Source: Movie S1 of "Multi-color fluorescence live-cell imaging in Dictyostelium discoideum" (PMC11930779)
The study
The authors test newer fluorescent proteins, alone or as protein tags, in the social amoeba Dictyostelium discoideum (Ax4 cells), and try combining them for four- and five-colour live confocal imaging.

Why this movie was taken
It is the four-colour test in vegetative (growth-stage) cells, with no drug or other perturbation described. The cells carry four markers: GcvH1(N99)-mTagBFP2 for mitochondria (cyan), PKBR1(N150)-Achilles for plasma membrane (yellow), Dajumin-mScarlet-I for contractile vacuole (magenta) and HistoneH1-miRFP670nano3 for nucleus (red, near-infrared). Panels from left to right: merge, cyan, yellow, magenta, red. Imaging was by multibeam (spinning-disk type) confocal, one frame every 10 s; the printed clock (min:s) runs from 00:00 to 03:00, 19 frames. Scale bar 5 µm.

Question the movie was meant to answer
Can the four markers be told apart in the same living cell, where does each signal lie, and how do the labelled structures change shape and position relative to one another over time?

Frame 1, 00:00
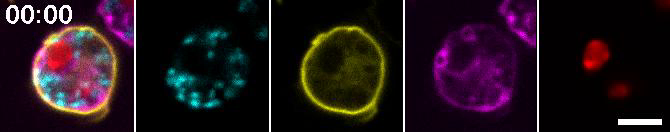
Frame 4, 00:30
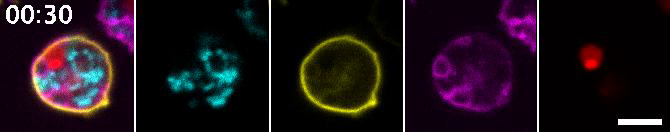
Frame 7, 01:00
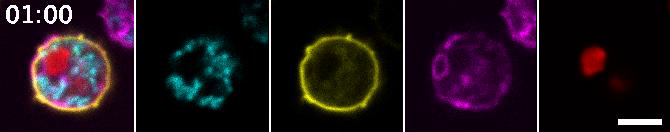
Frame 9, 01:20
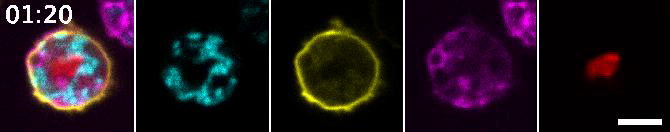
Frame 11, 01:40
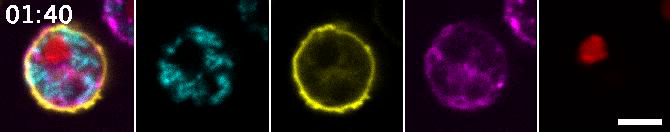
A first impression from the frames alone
Discharged bladder membrane stays compact at its site and reopens as several small lumens before one ring returns. Seen: the round Dajumin ring at 00:30 is a dense flat patch on the plasma membrane at 00:40. At 00:50 it is broken into a few bright pieces with small openings, and at 01:00 it is one elongated ring at the same place. My earlier notes found total Dajumin there nearly constant, so the membrane was condensed rather than lost from focus. Known: contractile vacuole membrane is kept after discharge. Inference: refilling starts from several subcompartments that later merge, which suggests a lasting docking site that organises the retained membrane.

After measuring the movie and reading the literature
Amoeba water-pump bladder flattens, then swells again
In one event in one amoeba, a water-pump bladder flattened into a dense patch at the cell edge and was a single ring again 20 s later at about the same place; the one frame between hints at internal divisions but cannot show whether they are separate small compartments.

Amoebae in dilute buffer pump out water with contractile vacuoles, bladders that fill, briefly fuse with the cell surface, empty and refill while keeping their membrane. The first reader saw one collapse to a patch, break into pieces with small openings and return as one ring, and inferred a docking site refilled from several subcompartments.

Three tests that claim needs cannot be run here: a fluid or pore reporter for discharge, fast thin z-stacks for counting lumens, and a docking factor. Everything below is one event, one bladder, one cell.

Seen: frame 4 has two walls and a dark interior, frame 5 a solid peak, frame 7 two walls again, all at 168 to 180 degrees on the cell edge. Marker signal is about steady from ring to patch, without channel saturation. That favours membrane compacted in place over simple loss of focus. Against it, a box following the bladder loses 13% by frame 6 and 18% by frame 7, and the site loses 31% between frames 1 and 2; the cell's section area also changes. Tilt or exchange with another plane is not excluded.

The middle step rests on frame 6 alone: a short sac crossed by a bright bar, a dip below it in two of three column bands, a shallow dip above. The printed figure shows the bar too, so this movie's encoding is unlikely to be its sole cause. A plain undivided sac almost never produced such a bar in simulation, which goes some way toward the first reader. But a single sac with a crossing bar produced it as readily as two lumens, and no model reproduced every feature. The lumen detector finds nothing in frame 6, yet it also misses simulated small lumens, so that null decides nothing. Two other compact phases at the site show one small lumen. Division is therefore plausible; separate lumens and merging are untested.

A lasting docking site is also untested: the edge peak wanders between 150 and 180 degrees over most of the movie.

The authors already arrow this bladder from 0 to 70 s as 'cycles of deformation'. Nearest opened work follows the same marker through filling and emptying; a review restates the cycle, and an earlier paper shows 'irregular ventricles and ducts'. Two key primary papers were closed to me.

Verdict: ordinary vacuole cycling, already known. What might be new is a divided refilling stage, supported by one ambiguous frame.

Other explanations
These are not all mutually exclusive; the first concerns only frame 6.
1) Separate small lumens that later merge (about 30% for the frame-6 step; 1 frame). For: plain sacs almost never gave a dominant bar (0% and 5% of runs), two lumens 98-100%, three 72%; crossbar score 69-91 median for two lumens, real 89.5, single sacs 14-33. Against: a single sac with a crossing bar gives the dominant bar in 100% of runs too, and no model reproduced all frame-6 features together (0% for all); two unequal lumens passed a stricter test in 21% of runs. The a check score also rated the solid patch of frame 5 at 67. Frames 1 and 10 show one lumen.
2) One lumen that tilts or moves through focus (about 15%). For: single plane, changing cell area, signal falling after the patch. Against: solid, thin, edge-parallel, brighter patch (peak 250 against 154.5 in frame 4) with signal steady from frame 4 to 5. Not excluded.
3) Another bladder arriving at 01:00 (about 10%). For: 18% lower signal, 10 s gap, neighbouring structures moving. Against: same angle and similar extent.
4) Compression as sole cause of the bar (about 10%). For: values step in row pairs. Against: present in luminance and in the printed figure, though both may share one source.

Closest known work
Nearest opened: PMC7262877. Same marker (GFP-dajumin), every 2.2 s; wild-type bladders last 33.5 s on average and fill and empty; copine A mutants seem to refill before complete emptying. Differs: reports diameter, duration and number of bladders, with no lumen count in the text read.
PMC9344532 (review, opened in passages): expulsion by kiss-and-run, then tubules elongate again and the cycle resumes; Rab8a, Disgorgin and LvsA in discharge and detachment. Same: retained-membrane cycle. Differs: no several-lumen stage in the passages read.
PMC1513554 (opened): dajumin-GFP bladder dynamics 'by formation of irregular ventricles and ducts', close in look to frame 6.
PMC5012570 (opened): discharge through a pore, giant kiss-and-run.
PMC1327671 (opened): ducts, cisternae, bladders, transient pores.
PMC2653498 (opened, only its reference list matched).
Could not be opened: PMC3315810 (Essid 2012), PMC2119701 (Heuser 1993). Gerisch, Heuser and Clarke 2002, 'Tubular-vesicular transformation in the contractile vacuole system', seen only as a citation; a lead, not a test.
Left as new: only a possible divided stage during refilling, 1 frame.

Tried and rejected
Closed-lumen detector: finds the rings, not frame-6 openings, but it also misses simulated small lumens (two-lumen models gave none in 17-21 of 60 runs and three-lumen models in 50-56 of 60; the detector found none in 40-100% of multi-lumen runs), so its silence is uninformative.
First crossbar simulation favours two lumens but its score also rates solid frame 5 highly. Stricter tests do not separate adjoining lumens from a sac with a crossing bar; JPEG stood in for the movie codec.
Signal conservation with following boxes: weaker than the fixed box suggested. Right-edge control box was 1911-3787 in frames 1-10, rising to 5887-8507 in 11-14.
Top and bottom bladders: shapes change, but lumen hits were too close to background to count. Angular kymograph: peak wanders from 150 to 180 degrees over frames 1-16, so a fixed point is not established.

